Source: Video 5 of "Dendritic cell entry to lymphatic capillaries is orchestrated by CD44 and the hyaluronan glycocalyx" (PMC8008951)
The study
The authors ask how dendritic cells, immune cells that leave tissue through lymphatic vessels, carry a coat of the sugar polymer hyaluronan on their surface, and what the hyaluronan receptor CD44 does in their contacts with lymphatic endothelium. They use cultured human and mouse cells and mouse skin.

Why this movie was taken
It is part of the description of untreated-type behaviour, using an antibody that does not block CD44 function. Human monocyte-derived dendritic cells, matured with LPS, were labelled live with anti-CD44 (mAb F10.44.2, FITC, green) and anti-ICAM3 (APC, red; a marker of the uropod, the rear protrusion of a moving leukocyte), then placed on a confluent monolayer of human lymphatic endothelial cells. The monolayer is unstained. Overlap of green and red looks yellow to orange. Single panel, spinning disc confocal, 20x objective, 37 °C. The printed clock is h:min and runs from 00:00 to 01:00 over 31 frames (about 2 min apart if evenly spaced). Scale bar 100 µm.

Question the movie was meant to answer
How are CD44 and ICAM3 distributed on the dendritic cells while they are on the endothelial monolayer, and does this change over time?

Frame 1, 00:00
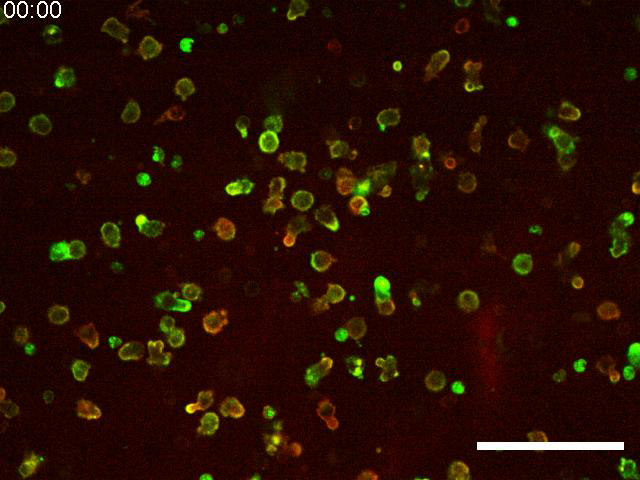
Mature dendritic cells have just been placed on a lymphatic endothelial monolayer, the barrier they must cross to leave tissue, and most have not yet committed to a front and a rear. In other work, such cells carry hyaluronan on their surface, held by CD44, and the endothelial receptor LYVE-1 binds that coat. A moving leukocyte typically builds a contractile rear protrusion, the uropod, where ICAM3 and often CD44 gather through links to cortical actin. The experiment asks whether CD44 stays spread over the surface or joins ICAM3 at such a pole; because this antibody does not block CD44, its adhesive function should be largely preserved.

At the start, many cells are rounded, about 15 µm across, with both markers tracing the whole plasma membrane. A minority are already polarised: some have a marker-rich cap at one end, and a few extend a bulb where CD44 and ICAM3 overlap while the cell body is dimmer, probably an early uropod. The CD44-to-ICAM3 balance varies between cells. Small bodies filled with CD44 signal are probably dying cells or fragments, and some apparent caps may be neighbours touching. The endothelium is unstained, so the frame cannot show whether cells lie on or beneath it.

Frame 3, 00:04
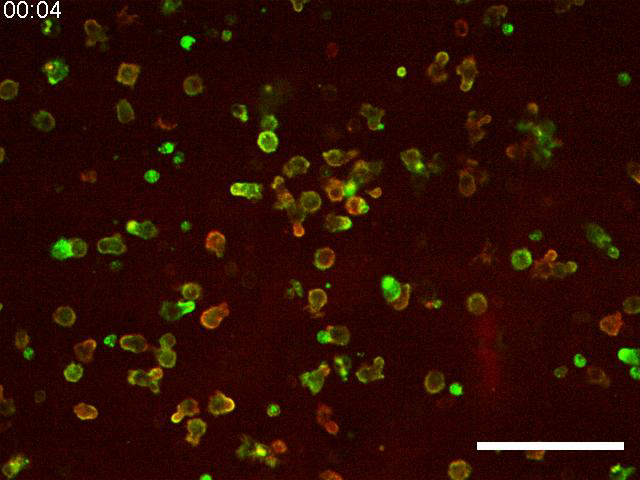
Some dendritic cells are now breaking symmetry, and CD44 goes with ICAM3 to the same pole. One cell that began with a double-labelled cap has pushed it out into a blunt knob within four minutes, and a many-lobed cell has resolved into a body with a single bulb. At this speed the cells are probably moving receptors already on their surface: RhoA-driven actomyosin contraction would narrow the rear, while ERM proteins would tether both receptors to the retracting cortex.

Cells that already had bulbs keep them, some swinging to a new angle, so the pole is stable while the body reshapes. Segregation is incomplete: one cell holds an ICAM3-rich knob while its opposite end broadens, still carrying CD44, probably as a spreading front. Net displacement is mostly only a few micrometres, so calling the bulbs rears remains provisional. Many round cells still show both markers around the whole membrane, so polarisation is not synchronous.

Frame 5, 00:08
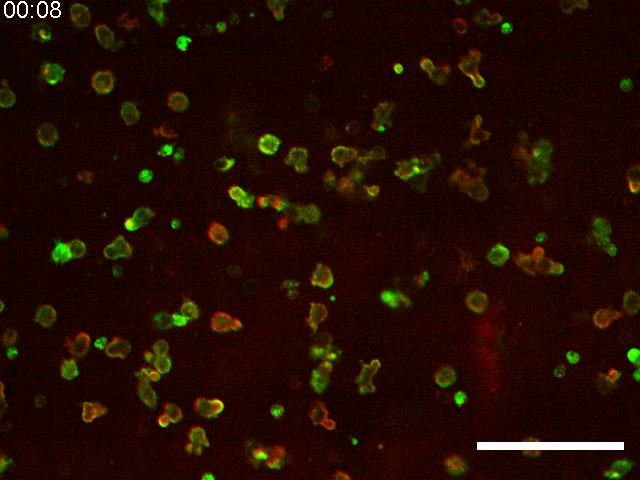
Several polarised dendritic cells are now pulling their bodies away from the CD44/ICAM3 bulb, which strengthens the case, left provisional earlier, that this pole is the rear. In two cells the bulb stays within a few micrometres of its earlier place while the dim body stretches or shifts about 10 µm away. A third shifts about 8 µm with its double-labelled cap trailing. Another lengthens into a lobed front and a thin stalk ending in a labelled knob. Probably actin-driven protrusion advances the front while actomyosin narrows the rear, and cortical tethering keeps both receptors there; the bulb may also stick to the endothelium.

The pole is flexible: one ICAM3-rich cell's knob shortens, or tilts out of focus, then re-extends at a new angle. Evenly ringed round cells persist, and one travels about 18 µm without a bulb. Since small bodies shift too, some displacement is probably passive drift of loosely attached cells.

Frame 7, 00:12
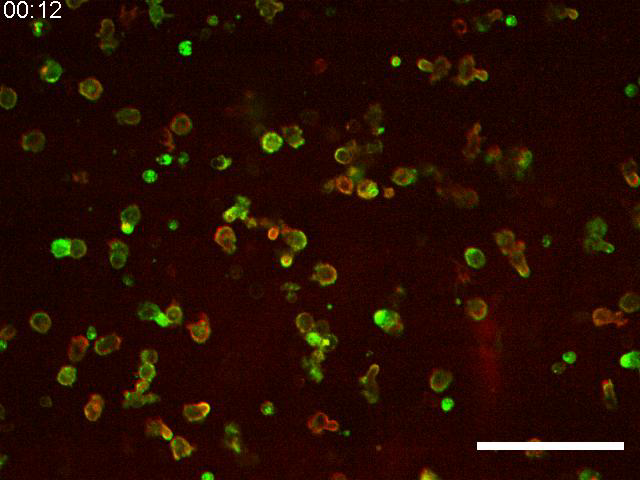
The established CD44/ICAM3 poles now mostly persist while the fronts change direction, so these dendritic cells steer by moving the body around a lasting uropod rather than building a new rear each time. In one cell the double-labelled bulb shifts only a few micrometres while the body swings round it by about 10 µm. Another cell's knob is similarly outpaced by its body, and a third keeps its bulb while the dim body turns ragged and then lengthens. Such pivoting suggests competing protrusions at the front and a stable contractile rear, probably anchored to the endothelium, though adhesion is not visible.

The pole can also be dismantled: an ICAM3-rich cell loses its tapered knob, rounds up within two minutes, then extends a new point in a different direction, probably as local contraction relaxes and re-forms. An elongated cell moves about 20 µm, its double-labelled tip apparently trailing. Many cells remain round and evenly ringed, so the response is still mixed.

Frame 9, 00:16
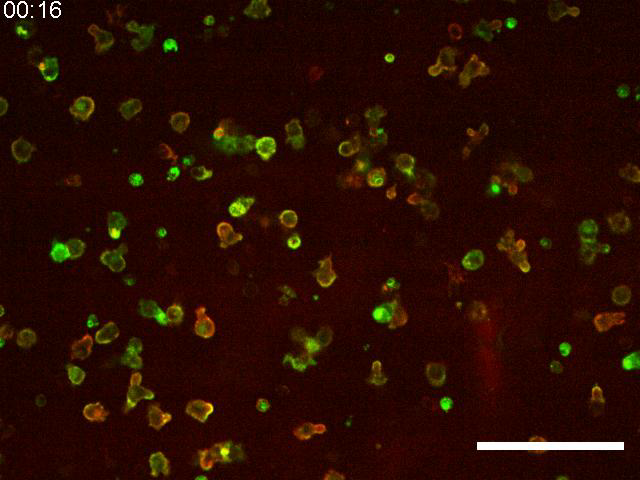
More of the dendritic cells now pair a narrow CD44/ICAM3 knob with a broad, dim front, the clearest division of membrane so far. One cell's base flares opposite its lasting knob, and another emerges from a cluster with a knob behind two forked protrusions. An ICAM3-rich cell shifts about 8 µm with its double-labelled bulb trailing, supporting the uropod reading. Probably branched actin spreads the front while actomyosin keeps the rear narrow and holds both receptors there.

Polarity can begin quickly but remains unsettled. A round, ringed cell gains a double-labelled cap opposite a dim extension within two minutes, then becomes spiky and more evenly labelled. The ICAM3-rich cell that had lost its knob builds a new one by 00:16, so the rear can be rebuilt. Other cells stay round; some move up to about 15 µm alongside shifting debris, probably by passive drift. One ring blurs as its cell leaves focus, which does not establish crossing.

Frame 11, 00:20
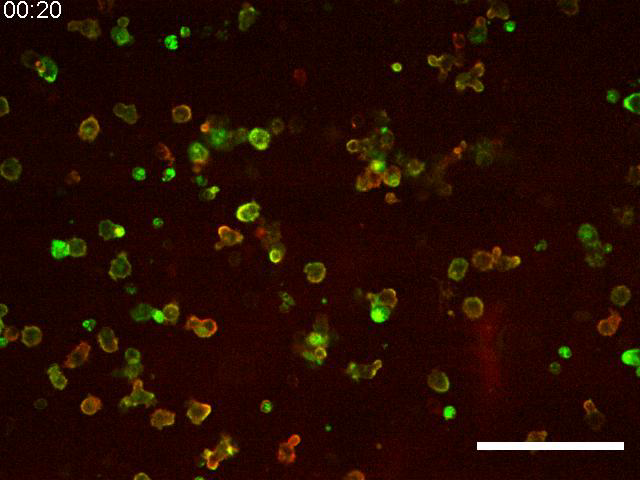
Some dendritic cells now translocate with the double-labelled pole trailing, which firms up its identity as a uropod. One ICAM3-rich cell travels about 20 µm in four minutes, body first, and keeps its CD44/ICAM3 knob behind it. Another advances about 10 µm with its dim body leading and its knob following. The rear is therefore not fixed in place: actomyosin contraction probably retracts it as actin extends the front, with both receptors tethered to that cortex.

Elsewhere the front turns around a nearly stationary knob: one flared base re-extends sideways, and another body swings beside its bright bulb. In a third cell, however, the knob swings about 10 µm round a body that barely shifts, which weakens the earlier suggestion that knobs are generally anchored to the endothelium.

Polarity also collapses: a tapered cell loses its point and is nearly round and evenly ringed by 00:20. Many other cells still show no clear pole.

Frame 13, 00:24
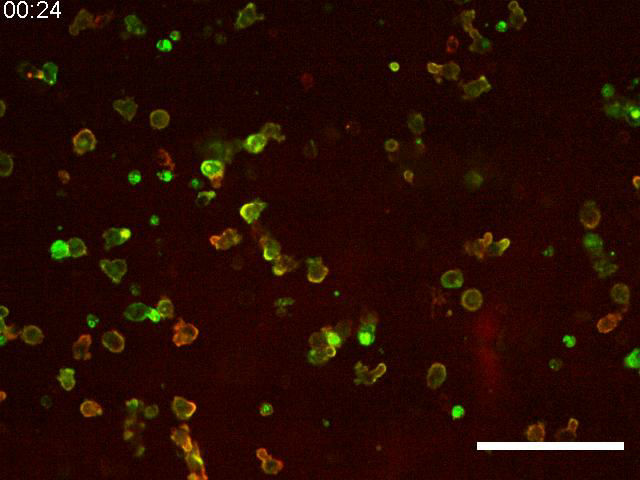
Some dendritic cells that had rounded up are polarising again, this time by gathering receptors into a broad crescent before any knob appears. One CD44-bright cell, which carried a knob and a ragged front at the start but was almost evenly ringed at 00:20, concentrates both markers along one side by 00:24 and pushes a thin, dimmer point from the opposite side. A nearby ringed cell that had lost its taper gains a double-labelled cap facing a ragged, dimmer extension. Actin-driven protrusion probably expands the front while cortical flow collects ERM-tethered receptors at the rear, though membrane stretching or folding could contribute to the contrast.

Established poles remain movable. One ICAM3-rich knob swings from the side to directly opposite a ragged front, and another moves round its cell as the body shifts about 13 µm. A third ICAM3-rich cell loses its two-lobed shape and becomes lumpy, again showing that polarity is reversible.

A dense aggregate largely vanishes within two minutes. Detachment or loss of focus is more likely than collective transmigration, which this view cannot establish.

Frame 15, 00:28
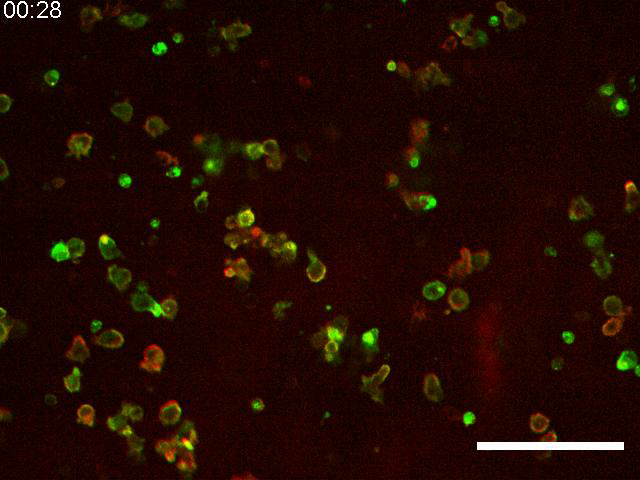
Newly broken symmetry now resolves in opposite ways, so gathering CD44 and ICAM3 into a crescent does not commit a dendritic cell to a lasting front and rear. The CD44-bright cell loses its point and becomes nearly ringed, whereas its neighbour briefly rounds, then extends a tapered, ICAM3-poor process about 10 µm long opposite its double-labelled edge. Probably actin protrusion outlasted cortical relaxation only in the second.

Mature poles persist during reorientation: one cell's double-labelled knob swings about 14 µm around its body, while another's labelled arm stays nearly in place as the body swings and flares beneath it. Both receptors probably remain tethered to one contractile cortex.

Some cells blur or disappear and similar clusters sharpen nearby within two minutes, favouring loose cells shifting in depth over transmigration. ICAM3 rims now lie on the same side of many cells, probably a between-channel offset rather than true separation from CD44.

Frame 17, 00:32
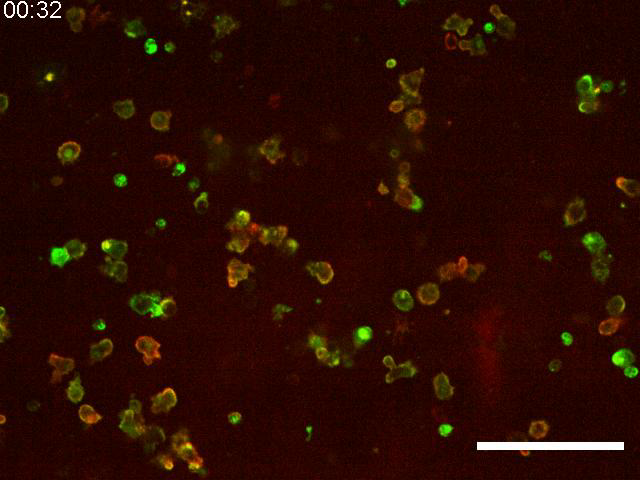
The dendritic cells with established poles keep reorienting around a persistent CD44/ICAM3 uropod. The clearest has gone from a stout labelled arm to a round double-labelled knob on a thin neck: the knob moves only about 7 µm while the dim, pointed body swings to its other side, about 20 µm away. In two others the labelled cap lasts as the body turns. Local actomyosin constriction probably shapes the neck while actin protrusion redirects the front.

The cell with the tapered process replaces its front: the process shortens and broadens, then a dimmer one emerges at a new angle. Its double-labelled edge shifts to stay opposite, so younger rears probably follow the front more readily.

Two evenly ringed cells travel about 20 µm in parallel without a pole, favouring passive drift. The one-sided ICAM3 rims fade across many cells together, supporting a channel offset. One small CD44-bright cell becomes a double-labelled spot within a faint halo, possibly by losing focus; this does not establish crossing.

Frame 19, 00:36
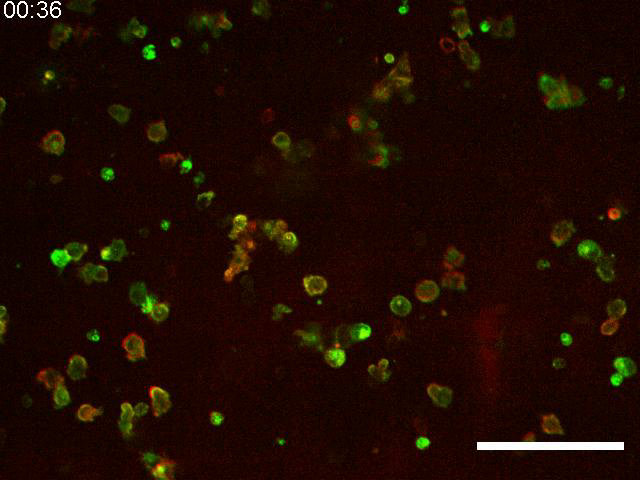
Several polarised dendritic cells now draw in their fronts, but losing the front does not always dissolve the CD44/ICAM3 rear. The clearest one still has its knob, neck and pointed body at 00:34; by 00:36 it is a compact group of three lobes. One of these sits within about 2 µm of the knob's earlier place and still carries nearly twice the ICAM3 and about 1.5 times the CD44 signal of the rest of the cell. Probably the front's actin network collapsed while the rear cortex kept its receptors, though tilting or loss of focus could contribute to the smaller outline.

In other cells the pole does dissolve. The cell that had just replaced its front broadens, then becomes nearly round and ringed by both markers, and a spiky neighbour comes to a similar ring. Receptors could respread as cortical flow and tension relax, without leaving the surface.

Polarity persists elsewhere: an oval cell develops a narrow end opposite a broad base, and another keeps its cap as it becomes teardrop-shaped. One ICAM3-rich cell shifts more than 10 µm cap-first, so displacement alone does not identify a rear. ICAM3 rims again line one side of many cells, consistent with channel offset. Whole clusters also shift, probably through loose attachment.

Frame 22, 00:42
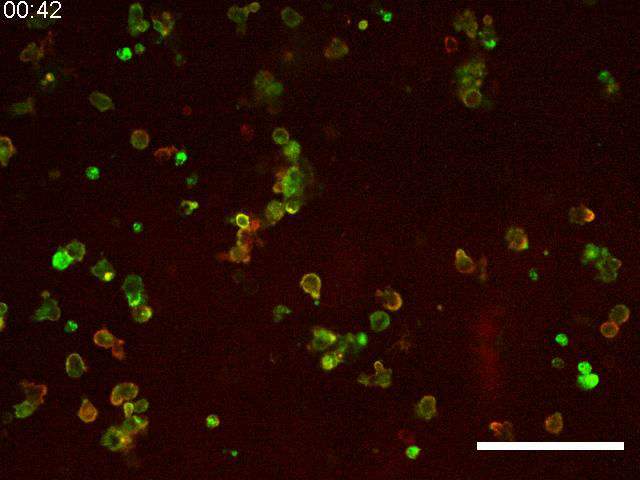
Several dendritic cells extend again after contracting, so loss of shape can be a pause in polarity. The clearest is the one that had contracted into three lobes: its CD44/ICAM3 knob stays within about 4 µm of one place, and a broad base spreads from it again by 00:40. Renewed actin assembly probably rebuilt the front on a rear that had persisted. A double-labelled cell that was ringed at 00:36 also draws out a narrow end.

Elsewhere receptors gather on the trailing side. An ICAM3-rich ringed cell shifts about 24 µm, ending with a double-labelled crescent behind a ragged, dim front. Another shifts about 31 µm and has a trailing cap by 00:42. A third moves about 12 µm within two minutes, its cap behind a dim body. This is not a rule: one cell glides about 26 µm and ends with its labelled rim toward the direction of movement. An unpolarised neighbour of the first cell also shifts about 17 µm the same way, so drift probably contributes to these distances.

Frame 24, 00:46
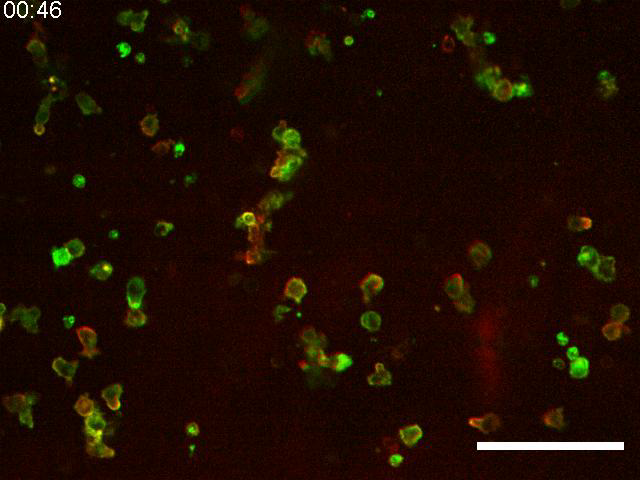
The dendritic cells still build, re-aim and dissolve their CD44/ICAM3 poles, with no sign of settling into one lasting axis. One cell lengthens to about 20 µm and by 00:46 carries a rounded, double-labelled knob, probably a new uropod. Another swings its dim front by roughly a quarter turn while its crescent moves to stay opposite, as expected if actin protrusion redirects the front and cortical flow resets a flexible rear. The cell with the knob on a neck draws in its side extension, yet its knob persists, again suggesting that the rear can outlast front collapse.

Polarity and displacement separate elsewhere. A cell with a trailing cap at 00:42 is nearly ringed by 00:44, yet shifts about 28 µm over the interval, so its movement does not depend on a visible pole. An ICAM3-rich cell that had advanced with its dim body leading at 00:20 still carries its knob, but now stretches and shifts about 12 µm knob-first. Passive drift probably contributes to both. ICAM3 rims on the same side of many cells at 00:46 again suggest channel offset.

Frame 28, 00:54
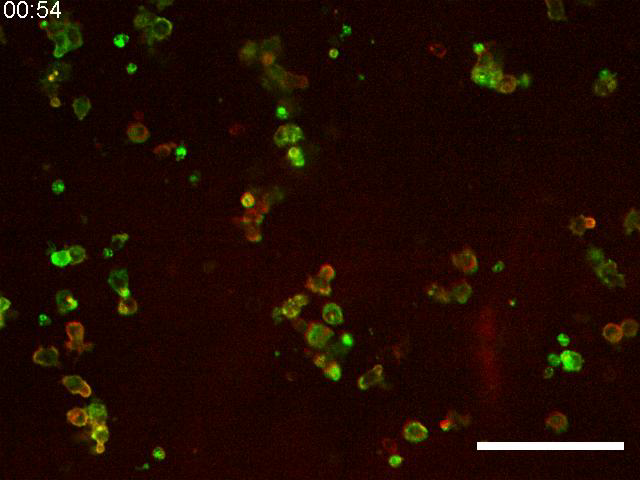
The clearest change is that broad CD44/ICAM3 crescents narrow into discrete uropods. One dendritic cell with a crescent shifts about 34 µm with that side trailing. By 00:52 it has a rounded, double-labelled knob over a ragged, dim base. Another, nearly stationary, tightens its ICAM3-rich cap into a round knob on a neck. Probably RhoA-driven constriction narrows the rear around receptors already gathered there, so a crescent can be an intermediate stage, though earlier ones relaxed instead.

A teardrop-shaped cell elongates, then moves about 25 µm, mostly after 00:50, its labelled end trailing. The older cell with a knob on a neck holds its spread base until 00:52, then becomes a tilted, elongated form; its knob stays within about 3 µm of its 00:46 position and still has about twice the body's ICAM3 signal. The rear can therefore stay in place while the front explores.

An unpolarised CD44-bright neighbour shifts roughly 26 µm in the same direction as the first cell, so drift probably contributes. One ICAM3-rich cell ends knob-first, and another loses its point and becomes ringed, so polarisation remains reversible and does not by itself reveal active migration.

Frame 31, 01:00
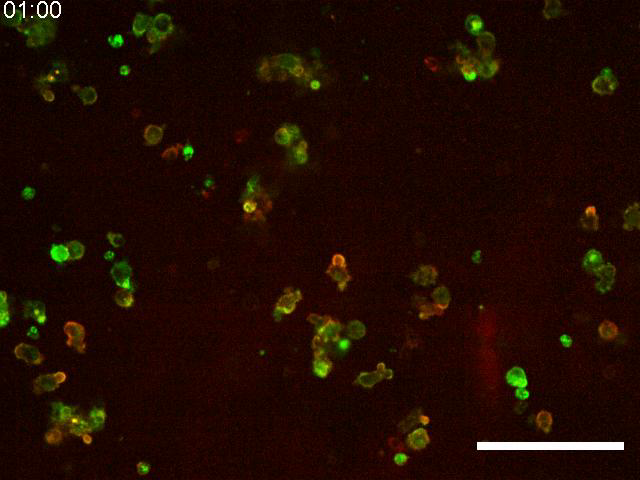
After an hour on the lymphatic endothelium, the dendritic cells that polarise still concentrate CD44 and ICAM3 at the same pole, while that pole keeps changing shape and angle. One cell narrows its broad cap into a double-labelled knob as its body shifts about 16 µm with that end trailing, again consistent with local actomyosin constriction. Another swings its knob by roughly a quarter turn. The cell with the oldest knob on a neck ends about 3 µm from where that knob stood at 00:02. A second lobe beside it carries nearly as much CD44 but only about half the ICAM3, so it is more likely part of the spreading body than a second uropod.

Polarity remains reversible: one cell gathers a crescent behind a ragged front, then jumps about 24 µm after 00:58 and ends spiky and nearly evenly labelled, though defocus may contribute. A cell with a knob on a neck shifts about 10 µm knob-first, so displacement still does not prove crawling. The population has also changed: lone cells have fallen from about 50 to about 16, and roughly 60% of the labelled area now lies in clumps, against a third at the start. Dendritic cells probably stick to one another as they meet, although some leave the focal plane. Crossing of the monolayer remains unestablished.

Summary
Mature dendritic cells on lymphatic endothelium collect CD44 and ICAM3 together at a rear pole. Some cells dissolve and rebuild that pole, while at least three keep theirs through essentially the whole hour. At 00:00 most cells are rounded, with both receptors around the membrane; a minority carry double-labelled bulbs. By 00:04–00:08 caps become knobs and dim bodies pull away from them, as expected of uropods. From 00:12 to 00:20 fronts swing around lasting knobs, and some knobs trail moving bodies. At 00:24 cells that had rounded up gather receptors in crescents; some relax by 00:28, while later crescents narrow into knobs (00:46–00:54). One cell draws in its front at 00:36 and re-spreads by 00:40 without losing its knob. Over the hour lone cells fall from about 50 to about 16 as more of the label collects in clumps, though some cells also leave focus.

Probably actin assembly extends the front, RhoA-driven actomyosin constricts the rear, and ERM proteins hold both receptors there. In T cells, ICAM3 and CD44 at the uropod associate with ERM proteins (PMC2808253); none of these regulators was imaged here. Passive drift contributes to displacement, and neither adhesion nor crossing can be judged directly because the endothelium is unstained.

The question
CD44 and ICAM3 surround the membrane of round cells and concentrate together at the uropod-like pole of polarised cells. In cells strongly polarised for both markers, excluding CD44-dominated objects, the two point within 30 degrees of each other in about 84% of measurements. Enrichment is incomplete: in the best-followed cell the knob has a median 2.0 times the body's ICAM3 signal but only 1.4 times its CD44. This is weaker for CD44 than the nearly exclusive uropod localisation described in a review that draws on this study (PMC8393520).

Individual cells change within minutes, but the population does not shift toward one state: among isolated objects large enough to measure, about a fifth are clearly polarised for both markers, with no steady trend. The movie therefore answers where the receptors are. Without a CD44-blocked comparison it does not show what CD44 does in endothelial contact.

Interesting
First, one uropod stays almost fixed while the cell explores around it. From 00:02 to 01:00 its knob remains within about 7 µm of its mean position and ends about 3 µm from its start, while the body swings, retracts and re-spreads. Such a knob could be an adhesive anchor; the same review describes dendritic cells attaching by the uropod before the front searches for junctions (PMC8393520). I am confident of the fixed position, less of adhesion to the endothelium. Image LYVE-1 beneath the knob, then add hyaluronidase.

Second, a lasting uropod does not guarantee a rear in the sense of movement. One ICAM3-rich cell keeps its knob while shifting about 130 µm in the hour, body-first around 00:20 but knob-first by 00:46. Drift may explain the later part. I am confident of the reversal, not its cause; fixed beads on the monolayer and a flow-free chamber would separate crawling from drift.

Third, some cell pairs last the hour. A CD44-bright, ICAM3-poor body stays beside a ringed cell from 00:00 to 01:00; it is cell-sized and changes outline, so it need not be dying. Another CD44-bright cell keeps its bright pole close to or against a ringed neighbour. CD44-bound hyaluronan or other receptors might hold such pairs, and similar contacts might build the clumps. I am confident of the pairing, not of adhesion. Add a viability dye, hyaluronidase and gentle flow.

